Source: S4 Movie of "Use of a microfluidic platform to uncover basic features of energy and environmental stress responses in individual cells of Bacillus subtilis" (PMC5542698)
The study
The authors grow Bacillus subtilis in a microfluidic device under constant medium flow at about 37°C, switch the flow to medium containing a stressor, and follow single-cell lineages for many generations to study activation of the general stress sigma factor σB.

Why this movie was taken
It is the vehicle control for the energy-stress experiments, in which the ATP-depleting drug CCCP is delivered in DMSO. Here the medium is switched to one with 0.055% DMSO only, the amount that accompanies 55 µM CCCP. The cells are strain MTC1801, called wild type (immotile hagA233V, ΔytvA, all four RsbR proteins present). Greyscale is the GFP channel, showing the σB-dependent reporter PrsbV-mNeonGreen (brighter when σB is more active). Cells grow in vertical side channels, with mother cells toward the bottom and the feeding/waste channel toward the top. One frame every 10 min; clock in hours:minutes, 00:00 to 26:30. The "DMSO" label appears when DMSO is introduced. No scale bar.

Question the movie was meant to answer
How does the reporter signal in the cells before the medium switch compare with the signal after it?

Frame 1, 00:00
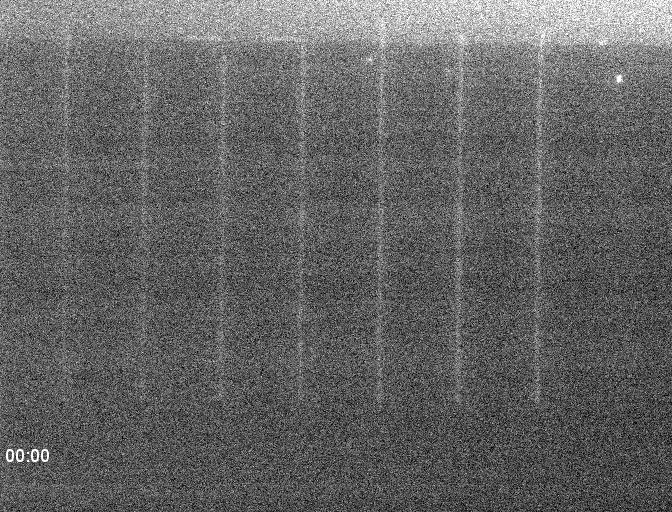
Each side channel holds a file of *Bacillus subtilis* descended from a mother cell at the closed end, whose growth pushes daughters toward the flowing medium. From other work, the anti-sigma factor RsbW holds σB inactive in unstressed cells and uses ATP to phosphorylate RsbV, its competing partner. Energy stress leads the RsbQ-RsbP phosphatase branch to dephosphorylate RsbV, while environmental stress acts through the RsbR-containing stressosome, RsbT and the phosphatase RsbU. Dephosphorylated RsbV captures RsbW and frees σB, which transcribes its own operon from PrsbV, the promoter driving mNeonGreen here. Because the reporter is probably stable, growth and division should dilute any past burst, so brightness reflects recent synthesis set against dilution.

The experiment asks whether DMSO alone, without CCCP, disturbs this switch.

Before the switch, σB appears to be mostly off: seven cell files show only a faint glow barely above the noise, fairly even along their length, with no cell standing out as strongly activated. That glow could be basal PrsbV activity, autofluorescence or both; this frame cannot separate them. The brighter feeding channel probably reflects fluorescence from the medium and says nothing about σB. One frame also cannot show growth, so this is simply the baseline.

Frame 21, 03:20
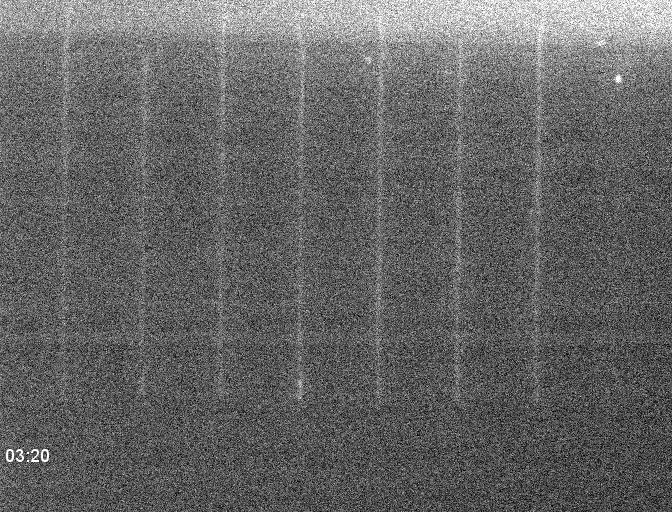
ΣB stays mostly off while the cells keep growing in plain medium; the DMSO label has not appeared. Cells at the open ends repeatedly extend into the feeding channel, some bending with the flow, and the files then end at different positions. This fits growth pushing daughters out to be washed away, turnover that should also dilute old mNeonGreen. The faint glow therefore probably needs continual replenishment, by basal PrsbV transcription, autofluorescence or both.

One exception appears by 03:20: the cell at the closed end of the fourth file, in the mother position, is modestly brighter than its neighbours, though it was not distinct at 02:50. It may be a spontaneous σB pulse, in which a little RsbV escapes phosphorylation and frees σB, with σB's transcription of its own operon amplifying the start. A sick, autofluorescent cell is also possible. Either way it precedes DMSO, so the baseline may include occasional single-cell brightening. Later fading through growth would favour a pulse.

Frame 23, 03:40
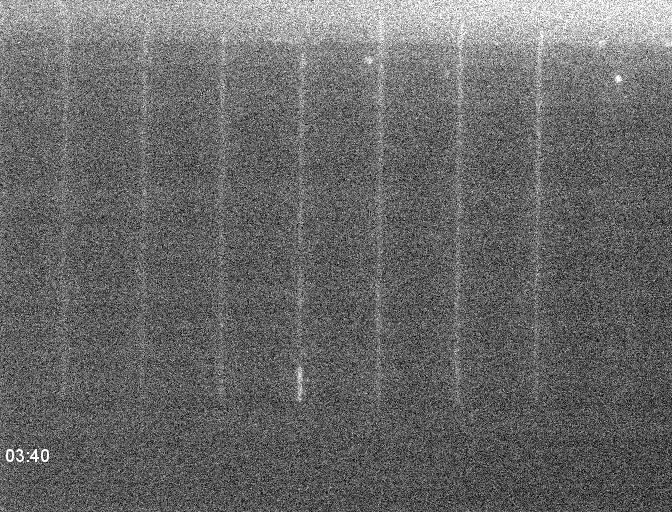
The mother cell at the closed end of the fourth file is still making mNeonGreen while it grows, so its σB is probably still active. Its signal strengthens through 03:30 and 03:40, and the bright stretch lengthens toward the open end to well over its 03:20 extent. Growth alone would dilute the reporter, so brightening during elongation means synthesis is outpacing dilution. This weakens the sick-cell explanation and favours a spontaneous pulse, with freed σB probably raising its own operon's output. Because mNeonGreen must be made and must mature, the signal lags σB, whose activity may already be falling.

A faint dim gap within the stretch hints that the cell is dividing into two sisters that share the reporter, but noise prevents certainty. The cells beyond it and the other six files stay at baseline. This confinement, with no DMSO label yet, points to an event within one cell or its immediate lineage rather than a response to the shared medium.

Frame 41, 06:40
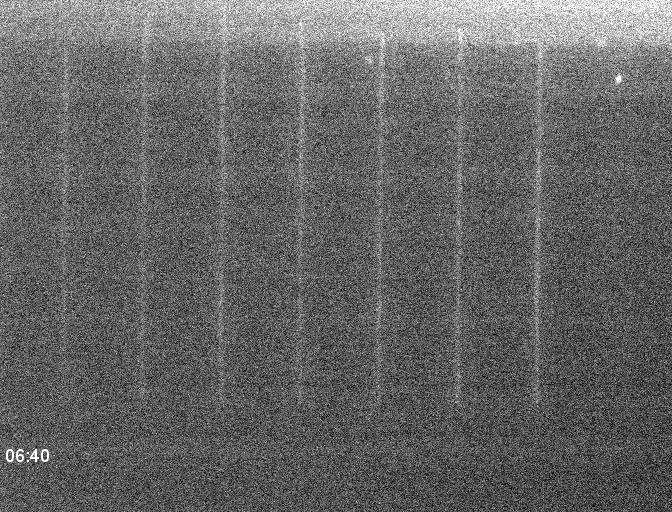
The fourth-file lineage has ended its σB pulse and is diluting the product by growth. By 04:10 the bright stretch is more than twice as long as at 03:40 but already about a third dimmer. The reporter summed over the lineage rises about fourfold from 03:20 to 04:00, then stays nearly level until 05:00 while the stretch keeps lengthening, so net mNeonGreen production probably lasted only about 50 min. The stretch doubles in length in about 20 min, and the glow is indistinguishable from baseline by 05:40 as the last bright cells leave the file. This is a stable reporter shared among growing descendants, which rules against a sick cell. Probably RsbW, with ample ATP, rephosphorylated RsbV and recaptured σB, overriding the operon's positive feedback.

The mother cell of the sixth file behaves differently. It brightens strongly from 04:00 to a peak at 04:30, nearly matching the fourth-file mother, yet the bright stretch stays about one cell long and is gone by 04:50 without a clear outward trail. A growing cell would have spread its reporter through descendants, so this may be a pulse in a cell that stopped growing and was lost, or an autofluorescent dying cell.

A third lineage, in the seventh file, brightens weakly near the closed end at 06:10 and shifts outward and lengthens by 06:40, as a small σB pulse in dividing cells would. With no DMSO label yet, the baseline is low σB activity punctuated by unsynchronised single-lineage events.

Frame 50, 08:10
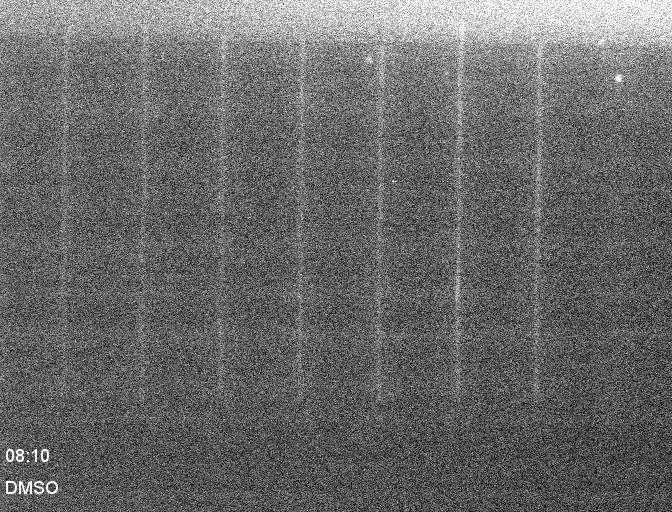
The cells have now met DMSO, labelled from 07:20, and their σB remains mostly off. After about 50 min of the label, at least two doublings at the earlier growth rate, no brightening is shared: each file's average stays within about 15% of its own pre-switch level. In other work, stressosome-signalled stresses give a synchronous σB response peaking roughly 30 min after exposure (PMC9765535), so that branch has probably not been triggered. Energy stress can be equally prompt: in the companion movie, 55 µM CCCP makes all eight files about threefold brighter within the same 50 min. The vehicle does nothing comparable, which suggests that ATP is ample and RsbW still holds σB.

Single lineages do brighten. The seventh-file lineage that was brightening before the label keeps moving outward and reaches the exit by about 07:00–07:10, completing a small pulse that owed nothing to DMSO. A weak stretch in the inner part of the fourth file at 07:20 moves steadily outward until about 08:00, doubling its distance from the closed end in roughly 25 min. The sixth file shows a weak stretch midway along at 07:20 and a brighter, one-cell-long stretch nearer the closed end at 08:00–08:10, about twice its neighbours. These resemble the pre-switch events, and cells still spill into the feeding channel, so growth continues.

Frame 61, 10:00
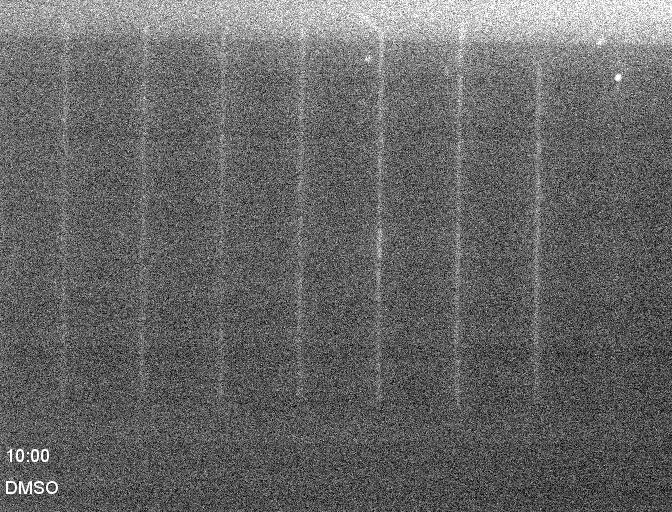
By 2 h 40 min after the DMSO label appears, most cells still hold σB off, with a few small pulses and one weak cluster of brightening. The sixth file's bright stretch at 08:10 is gone by 08:20. Dilution at a 20-min doubling would remove only about a third in that time, so the cell was probably lost or lysed, or left focus. The file itself keeps growing: its outermost fifth is missing at 08:40 and refilled by 08:50, which needs a doubling time of about 30 min or less.

Cells nearest the closed end of the first, fourth, sixth and seventh files brighten by about 45% around 09:00–09:30, while the third and fifth files hardly change. Slightly stronger illumination from about 08:10 to 09:10 explains only part of this. In the seventh file a bright stretch then moves outward, which fits a small σB pulse. The cluster could be chance or a weak, delayed DMSO effect, but it is small and fades by 10:00.

The fifth file gives the clearest pulse of this interval. A stretch in its inner part at 09:40 brightens and moves outward to lie midway along at 10:00, with distances doubling in about 20 min, so its cells made mNeonGreen faster than growth diluted it. In other work, energy stress can cause repeated unsynchronised pulses or a single synchronous one (PMC10431680); neither lasting pulsing across the files nor a large shared burst has appeared.

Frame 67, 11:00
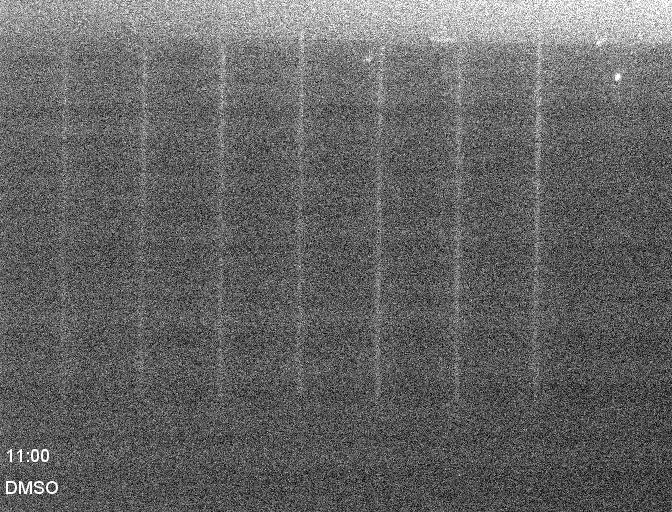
The fifth-file lineage has ended its small σB pulse and is diluting the mNeonGreen as it grows. The bright stretch midway along the file at 10:00 is nearer the open end and less distinct at 10:10, is only a diffuse glow close to the exit at 10:20, and cannot be picked out by 10:30. This outward shift supports a doubling time of about 20 min, so DMSO has not obviously slowed growth. Dilution and washout both remove the signal. No renewed brightening follows in the cells left behind, so RsbW has probably recaptured σB.

The seventh file stays slightly brighter in its outer half. Descendants of the cells that brightened near its closed end at 09:10–09:30 pass through this region until about 10:30, which explains part of the glow; uneven illumination or a slightly higher basal output could explain what remains. The sixth file's brief brightening near its exit at 10:50 is too fleeting to interpret.

The weak closed-end brightening seen in several files around 09:00–09:30 has not been sustained. By 11:00, 3 h 40 min into DMSO, the files lie near their pre-switch level, which further weakens the case for a delayed energy-stress response.

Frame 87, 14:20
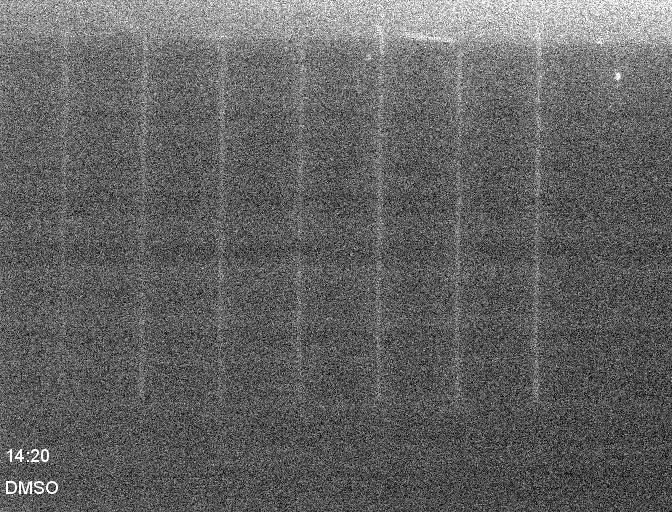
The cells keep σB mostly off through seven hours of DMSO, and no rise is shared or lasting between 11:00 and 14:20. The clearest change is in the third file: its mother cell and nearest daughters brighten weakly from about 12:20, by up to roughly three-quarters at 12:50–13:00, and the glow spreads outward and fades by about 14:00. That course, several frames long and followed by spreading, fits a weak σB pulse diluted among descendants. The sixth file is slightly brighter midway along at 12:40 and ordinary again by 13:10, and the seventh has a brighter outer stretch at 13:20–13:30 that leaves at the exit; either is at most a minor pulse. None approaches the fourth-file pulse before the switch.

Cells still reach into the feeding channel and are cut back, and at 14:20 some lie bent across it between the fifth and sixth files. Growth therefore continues; at the earlier rate this interval spans roughly seven to ten generations, so the steady glow cannot be mNeonGreen left from an old burst. RsbW probably still has enough ATP to keep RsbV phosphorylated.

The seventh file remains brightest and the first faintest, while the feeding channel brightens in the same direction. This favours uneven illumination over higher basal σB activity in the seventh file.

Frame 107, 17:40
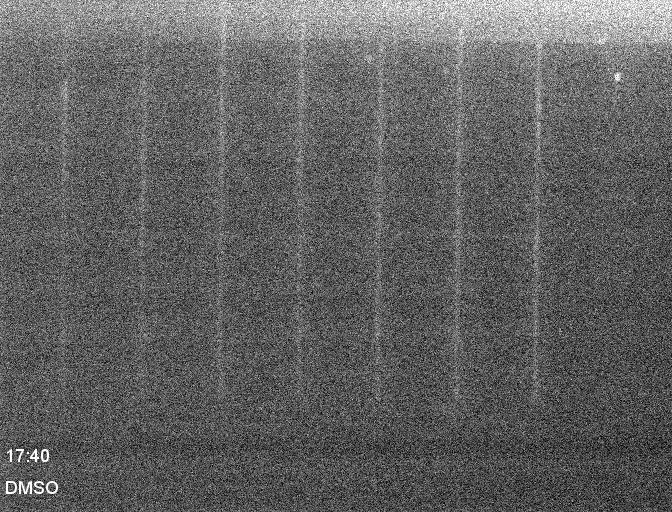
The cells still hold σB mostly off more than ten hours after the DMSO label appeared, but separate lineages pulse weakly during this interval. The seventh file's mother cell brightens at 14:20–14:40, and the bright stretch moves outward frame by frame to reach the exit by about 16:00, doubling its distance from the closed end in roughly 25 min. This is a clear small σB pulse carried away by growth. In the second file, the mother cell and its nearest neighbours roughly double in brightness at 15:40–16:00; the glow then spreads outward, dims and is gone by about 17:10, the same dilution pattern as before the switch.

The sixth file's innermost cells also brighten from about 15:20, but by 16:20 the glow is gone and the closed end itself is briefly without cell signal, refilled by 16:30. Those cells probably lysed or slid outward, so σB activity there is less certain. A weak stretch midway along the same file at 17:10 is carried out by 17:40. The first file shows a bright stretch near its open end only at 17:40.

The files pulse about an hour apart and do not rise together, which fits spontaneous events better than a response to the shared medium. Growth continues: the seventh file ends short of the feeding channel at 15:30, then reaches it again. RsbW probably still has ample ATP.

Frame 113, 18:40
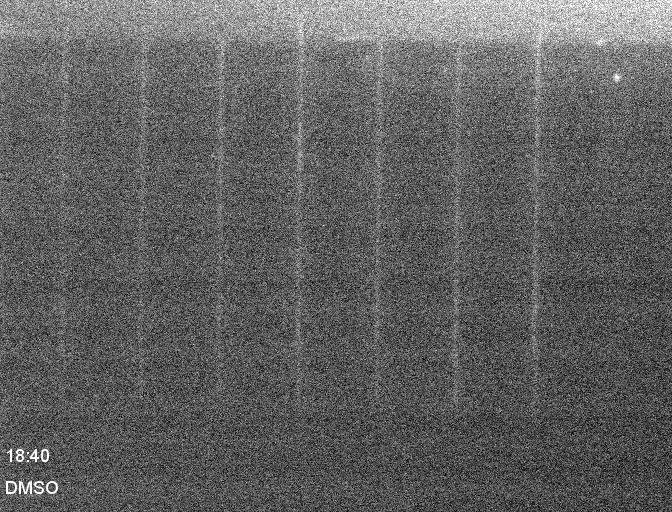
One lineage in the fourth file is probably passing through a small σB pulse while growth carries it outward. A faint bright stretch can be picked out near the closed end by about 18:10. It shifts steadily toward the open end over the next 30 min and stands out most in the outer part of the file at 18:40. Its distance from the closed end roughly doubles between 18:20 and 18:40, so cells still double in about 20 min after more than 11 h of DMSO. Holding or gaining brightness during that growth requires new mNeonGreen synthesis, though the signal remains far weaker than in the mother-cell pulse before the switch.

The first file's bright stretch from 17:40 is no longer distinct at 17:50; those cells lay near the exit and may have been washed out, so a pulse there stays unproven. The other files remain near baseline. A lone lineage fits the sporadic pulsing seen before DMSO better than a response to the shared medium.

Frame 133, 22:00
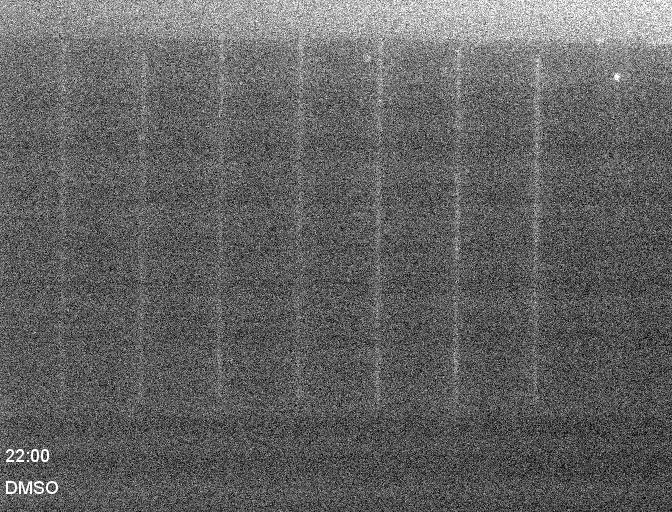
The cells keep σB mostly off nearly 15 h into DMSO, and the only changes stay within single lineages. The fourth-file lineage that was brightest at 18:40 can no longer be picked out by 19:10. At its earlier pace, growth would have carried those cells past the exit by then, so washout alone can explain the loss, and whether σB had already shut off in them is unknown. The cells left behind are ordinary at 22:00, so the activity did not spread through the file.

A lineage in the seventh file also brightens weakly. It stands out most at 19:00–19:10 as it crosses the outer half, and is lost at the exit by about 19:20. Its distance from the closed end doubles in roughly 23 min, so it is probably another small pulse in growing cells. At 22:00 the sixth file shows short brighter stretches, one midway along and one near the closed end, but they are too close to the noise to call pulses.

Files again extend into the feeding channel around 20:50, while the second and seventh end short of it at 22:00, so outgrowth and loss continue. With dilution still running, the steady faint glow fits RsbW continuing to hold σB, without a cumulative DMSO response.

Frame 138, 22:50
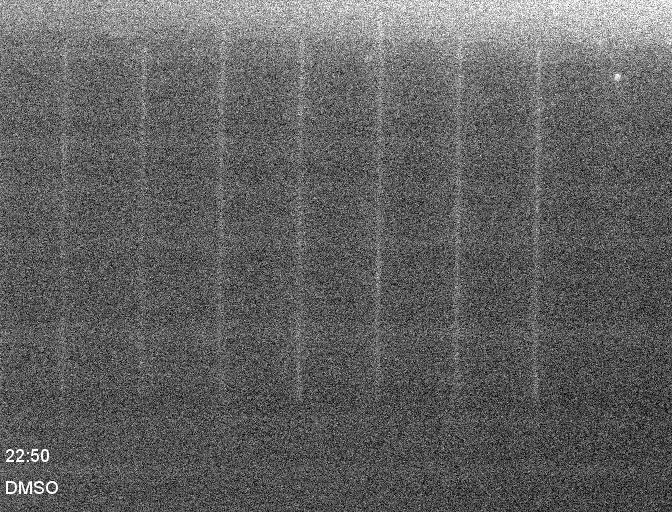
The cells keep σB mostly off after 15.5 h of DMSO, and this interval adds no pulse that can be followed with confidence. The sixth file's faint stretch near the closed end at 22:00 is already hard to separate from its neighbours at 22:10–22:20. A small pulse quickly diluted by growth would look like this, but so would noise. The stretch midway along that file was also ordinary by 22:50.

One lineage in the fifth file may now be pulsing: a slightly brighter stretch in the inner half at 22:40 lies nearer the middle at 22:50. It remains close to the noise.

The seventh file, short of the exit at 22:00, reaches into the feeding channel by 22:10–22:20 and is short again by 22:50, so rapid outgrowth and loss continue. Whatever brightening occurs stays weak and confined to single files, as before the switch, and RsbW probably retains ample ATP.

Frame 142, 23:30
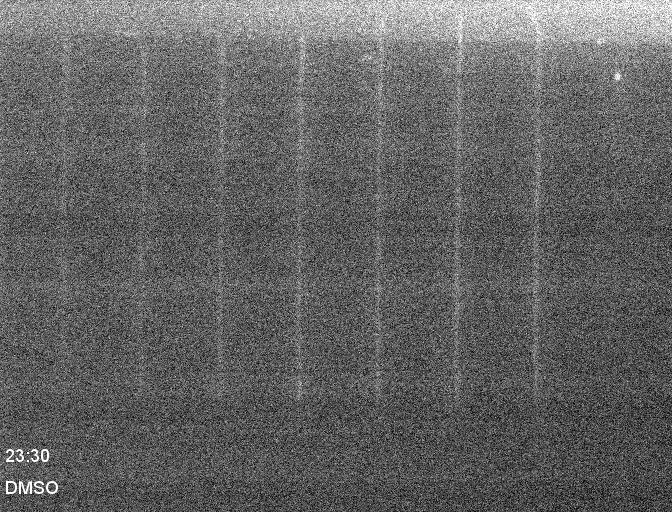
The cells still keep σB mostly off 16 h after the DMSO label appeared, and this interval adds no clear pulse. The fifth file's brighter stretch at 22:50 is already hard to tell from its neighbours at 23:00 and does not reappear further out. Any σB activity there was therefore small and brief, its mNeonGreen quickly diluted by growth, or the brightening was only noise; it should not count as a firm pulse.

The cells are still growing fast. The sixth file reaches the feeding channel at 23:00, ends short of it at 23:10 after losing its outermost cells, and is back in the channel by 23:20. The seventh, short at 23:00, reaches it by 23:10, and its end bends within the channel at 23:30. With such rapid turnover, the unchanged faint glow again points to steady basal output or autofluorescence, and RsbW probably remains well supplied with ATP.

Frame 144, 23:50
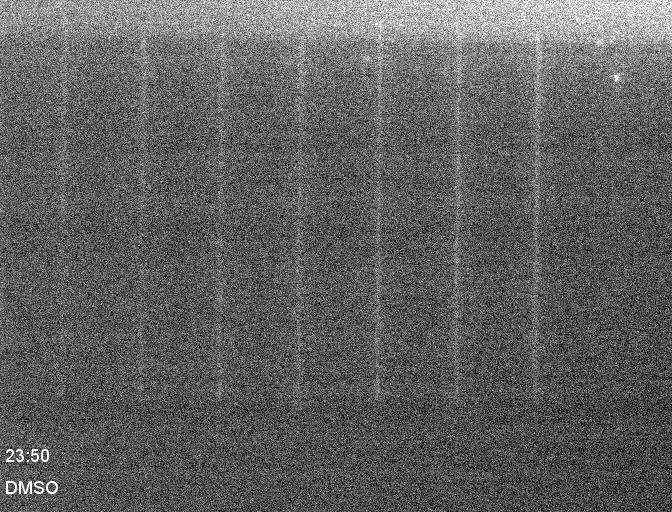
The cells keep σB mostly off about 16.5 h after the DMSO label appeared, and no lineage produces a pulse that can be followed through this interval. The mother cell of the fourth file looks marginally brighter at 23:30 but is ordinary by 23:40. This is within the noise, and a real pulse would leave mNeonGreen that growth dilutes over several frames, as in the pre-switch event.

Growth and loss continue out of step between files. The fifth file reaches into the feeding channel at 23:30, ends near its mouth at 23:40 and is back in the channel by 23:50, while the second extends into the channel at 23:40 and has been cut back by 23:50. Cells this productive are unlikely to be short of ATP, so RsbW can probably still phosphorylate RsbV and hold σB. The interval adds to the evidence that the vehicle alone leaves the reporter at its pre-switch baseline.

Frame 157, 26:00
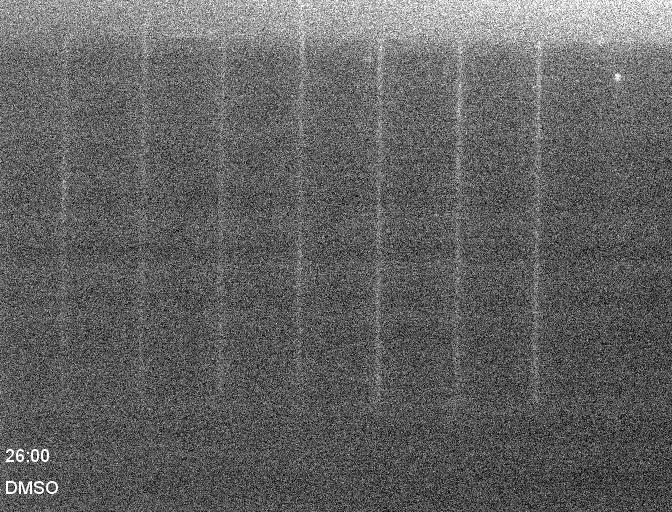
The cells still hold σB mostly off 18 h 40 min after the DMSO label appeared, with no rise shared across the seven files. Three lineages brighten modestly. In the fifth file, the mother cell nearly doubles in brightness at 25:00, and a weak glow lingers in the innermost part of the file through about 25:50, probably a small σB pulse being shared among descendants. In the sixth file, a weak stretch in the inner part at 24:40–24:50 shifts outward until an outer stretch stands out at 25:50–26:00, as expected for a pulse carried by growth. At 26:00 a short stretch midway along the first file, normally the faintest, also stands out; its origin nearer the closed end is too faint to trace with confidence.

Uneven illumination cannot readily explain such local brightening within a file, so these may be independent events in which a little unphosphorylated RsbV briefly frees σB. All are far weaker than the fourth-file mother-cell pulse before the switch.

Growth continues: the fourth file, ending near its mouth at 24:10, extends well into the feeding channel by 26:00. At the earlier growth rate this interval covers about five or six generations, so the unchanged glow again means reporter synthesis stays near baseline. RsbW probably still has the ATP to restrain σB, and the vehicle alone produces no visible cumulative response.

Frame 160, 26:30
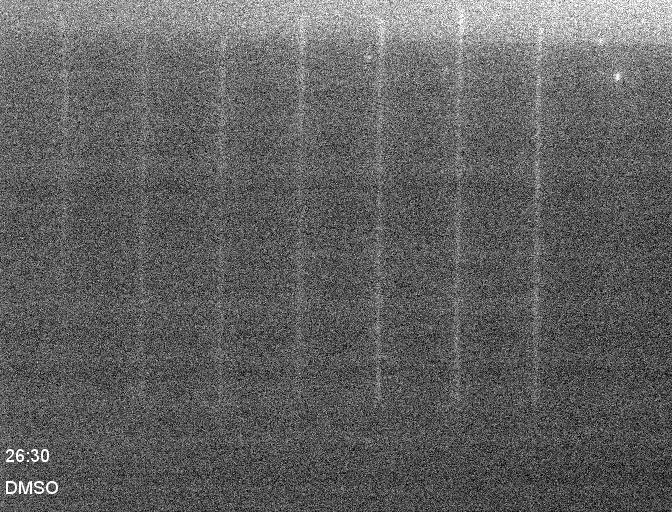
The cells end the movie with σB mostly off, 19 h 10 min after the DMSO label appeared. The first-file lineage that stood out midway along at 26:00 lies further outward at 26:10 and close to the exit by 26:20, as growth carries it along. That coherent movement strengthens the case for a small, real σB pulse, now being lost through dilution and washout. The sixth file's outer stretch, already close to the exit, cannot be separated from its neighbours by 26:30, as expected once those cells leave.

Growth continues: the sixth file's end lies bent across the feeding channel at 26:20, and the fourth to sixth files all reach into the channel at 26:30.

Overall, the reporter after the switch stays close to its pre-switch baseline: a faint glow with weak pulses in single lineages, the strongest of them before DMSO. The cells look about 12% dimmer over the last eight hours than before the switch, but fixed debris dims equally, so this reflects the imaging rather than less σB. The one cluster of weak brightening, at 09:00–09:30 near the closed ends of several files, was brief. RsbW probably kept enough ATP to restrain σB throughout, so a strong response to CCCP in this vehicle could not readily be blamed on DMSO. Small changes in weak-pulse frequency would be hard to detect in seven noisy files.

